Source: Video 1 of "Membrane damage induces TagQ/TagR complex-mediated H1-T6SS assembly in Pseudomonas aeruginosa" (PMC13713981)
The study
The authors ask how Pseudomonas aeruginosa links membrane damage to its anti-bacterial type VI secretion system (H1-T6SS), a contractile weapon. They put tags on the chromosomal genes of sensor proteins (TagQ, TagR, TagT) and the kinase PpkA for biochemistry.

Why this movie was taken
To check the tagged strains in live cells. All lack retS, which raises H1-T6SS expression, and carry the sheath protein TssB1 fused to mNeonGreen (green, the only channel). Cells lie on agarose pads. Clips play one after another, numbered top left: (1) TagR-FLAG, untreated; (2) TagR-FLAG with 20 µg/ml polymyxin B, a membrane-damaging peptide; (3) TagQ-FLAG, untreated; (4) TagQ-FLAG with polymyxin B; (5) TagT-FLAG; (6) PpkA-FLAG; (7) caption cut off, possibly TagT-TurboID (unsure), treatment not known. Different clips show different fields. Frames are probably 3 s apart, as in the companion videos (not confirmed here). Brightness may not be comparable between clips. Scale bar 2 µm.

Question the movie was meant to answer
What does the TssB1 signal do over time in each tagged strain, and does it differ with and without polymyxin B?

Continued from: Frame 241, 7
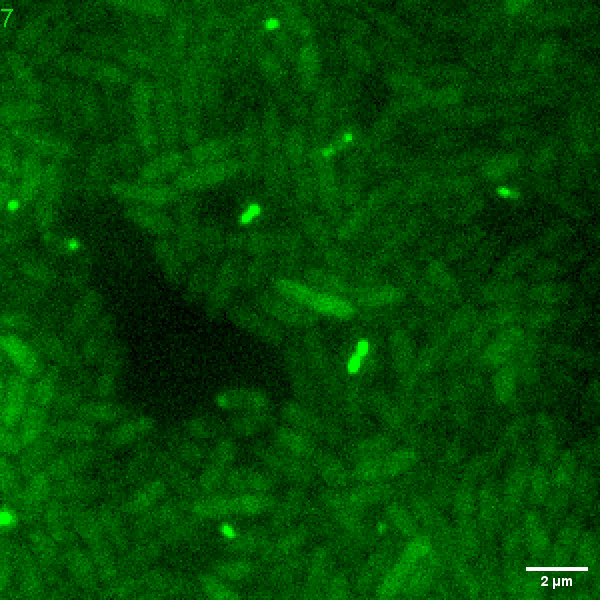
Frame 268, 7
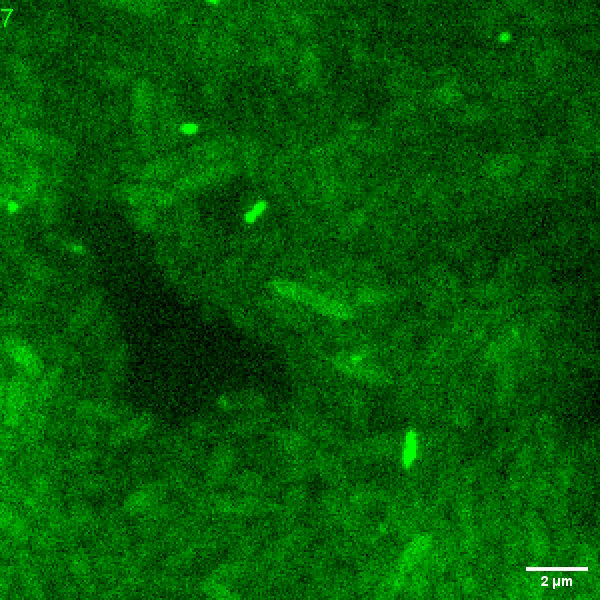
TagT-TurboID cells, if the label is right, are cycling working sheaths rather than holding aggregates, and one exchange shows which neighbour built first. Below and to the right of centre, a single short assembly appears beside an evenly filled rod. Four frames later that rod loses its pool and a second lobe stands end-to-end with the first, all within one frame. This order fits a strike from the first cell and local retaliation by the second.

Near the centre, the two-lobed structure nearly collapses early on while an oblique rod across it briefly brightens, then returns to about 1.2 µm two or three frames later. It shortens and lengthens several more times before largely disappearing, as the oblique rod refills with TssB1 around a small remnant, consistent with ClpV1 recycling. The structure was longer than this rod is wide, so two facing assemblies in neighbouring cells now seem likelier than one bent sheath. The pair above centre shrinks to one focus and lengthens again, suggesting rebuilding at the same contact.

Whole steps fit between single frames here, so frames may be further apart than 3 s in this clip, and I give no times. Several other foci vanish and a few form, so this looks like turnover, not a surge. Damage sensing remains untested because treatment is unknown.

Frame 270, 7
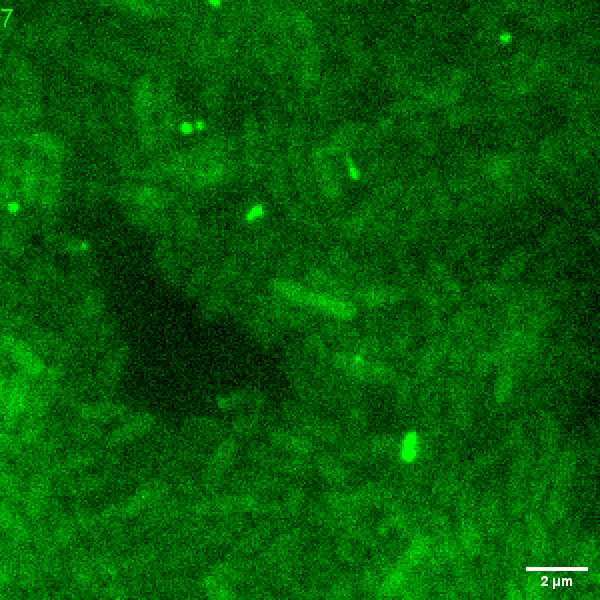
TagT-TurboID cells, if the label is right, are mainly firing assemblies already built and starting a new one. In the pair to the lower right, the combined structure shortens from about 1.3 to 1.0 µm and thickens, mostly in the last step. Shortening with widening fits contraction of at least one sheath more than disassembly, which should dim it. The pair above centre also shortens, from about 0.9 to 0.65 µm, but more gradually, so contraction and early recycling are both possible.

In the upper-left group, an elongated assembly rounds up and a smaller focus appears beside it. It may have contracted as an abutting cell answered, but a leftover piece of the same structure is possible.

Up and right of centre, a thin sheath appears within one frame and brightens to about 0.7 µm by the last, most strongly at one end. In other work a sheath takes about 9 s from first signal to contraction (PMC11881912), so polymerising this far between frames is possible, more easily so if this clip was sampled more slowly than every 3 s; the sheath may also have moved partly into focus. The refilled oblique rod stays loaded with soluble TssB1, with no new assembly yet.

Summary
*P. aeruginosa* polymerises TssB1 with TssC1 into a sheath, contracts it to drive out toxins, and recycles the subunits, in other work through ClpV1. Every tagged strain shown builds sheaths, and cytoplasms empty around assemblies then refill as these shrink. Times assume 3 s frames. In clip 1 (TagR-FLAG, untreated) a few sheaths form and disperse, two of them facing each other across a contact. In clip 2 (polymyxin B) assemblies rise from about 12 to 30. Clip 3 (TagQ-FLAG, untreated) goes from the low twenties to about 30, and one cell runs a full cycle in about 40 s. In clip 4 (polymyxin B) loading takes about 6 s in one cell; assemblies climb to just over 30, then fall to about a dozen. Clips 5 (TagT-FLAG, untreated) and 6 (PpkA-FLAG) stay sparse, about 6–7 sites in over 200 cells and 4 in about 150 at first, but touching cells build facing sheaths in repeated rounds. Clip 7 (possibly TagT-TurboID) starts with about nine sites, some apparently contracting; its steps are abrupt, so its frames may be further apart. Contraction itself is mostly too fast to resolve.

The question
Partly answered. TssB1 behaves alike in every strain, moving from an even pool into assemblies and back, so the tags do not abolish assembly or recycling; clips 1–6 show this well, clip 7 less clearly because its cells are faint. The polymyxin B effect is less certain. TagR-FLAG is suggestive: few assemblies in clip 1, rising within clip 2. It also matches the untagged parent in a companion movie, which holds about five or six bright assemblies untreated and rises from about 25 to 40 with the same drug. TagQ-FLAG is ambiguous: similar totals in clips 3 and 4, though a larger share of cells at the start of clip 4, then a decline. The parent's assemblies also decline after EDTA or polymyxin B nonapeptide, and pad imaging may catch mainly the waning phase (PMC11881912). TagT-FLAG is untreated and PpkA-FLAG has no stated treatment, so neither has a drug comparison here. Different fields, crowding, and the lack of a pre-drug baseline or sensor deletions prevent a firm conclusion.

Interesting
1. One assembly can nearly empty a cell's TssB1 pool. Subunit supply may limit cells to one or two sheaths at a time. The depletion is clear; the limit is a guess. Vary TssB1/TssC1 levels together and measure sheath number, length and pool intensity.

2. Some contacts are used repeatedly while most touching cells stay idle. In clip 5, two rods that had been recycling their sheaths rebuilt them facing the same partners, and contacts in clips 3 and 6 also cycle. This could mean renewed injury or a retained baseplate. Repeat use is fairly sure, the cause unknown. In other work the H2-T6SS starts such duels (PMC11323562). Label baseplate and sheath together, and mix cells with partners lacking H1-T6SS, H2-T6SS or *tagT*.

3. Untreated TagQ-FLAG is busier than untreated TagR-FLAG and several-fold busier than the untreated parent. Losing TagQ blocks baseplate assembly on contact with competitors (PMC6657622), so a crippled sensor does not explain it; an oversensitive one, density, sister duelling or handling might. My confidence is low. Compare tagged and untagged strains at matched density, blinded, with Fha1 phosphorylation measured in parallel.

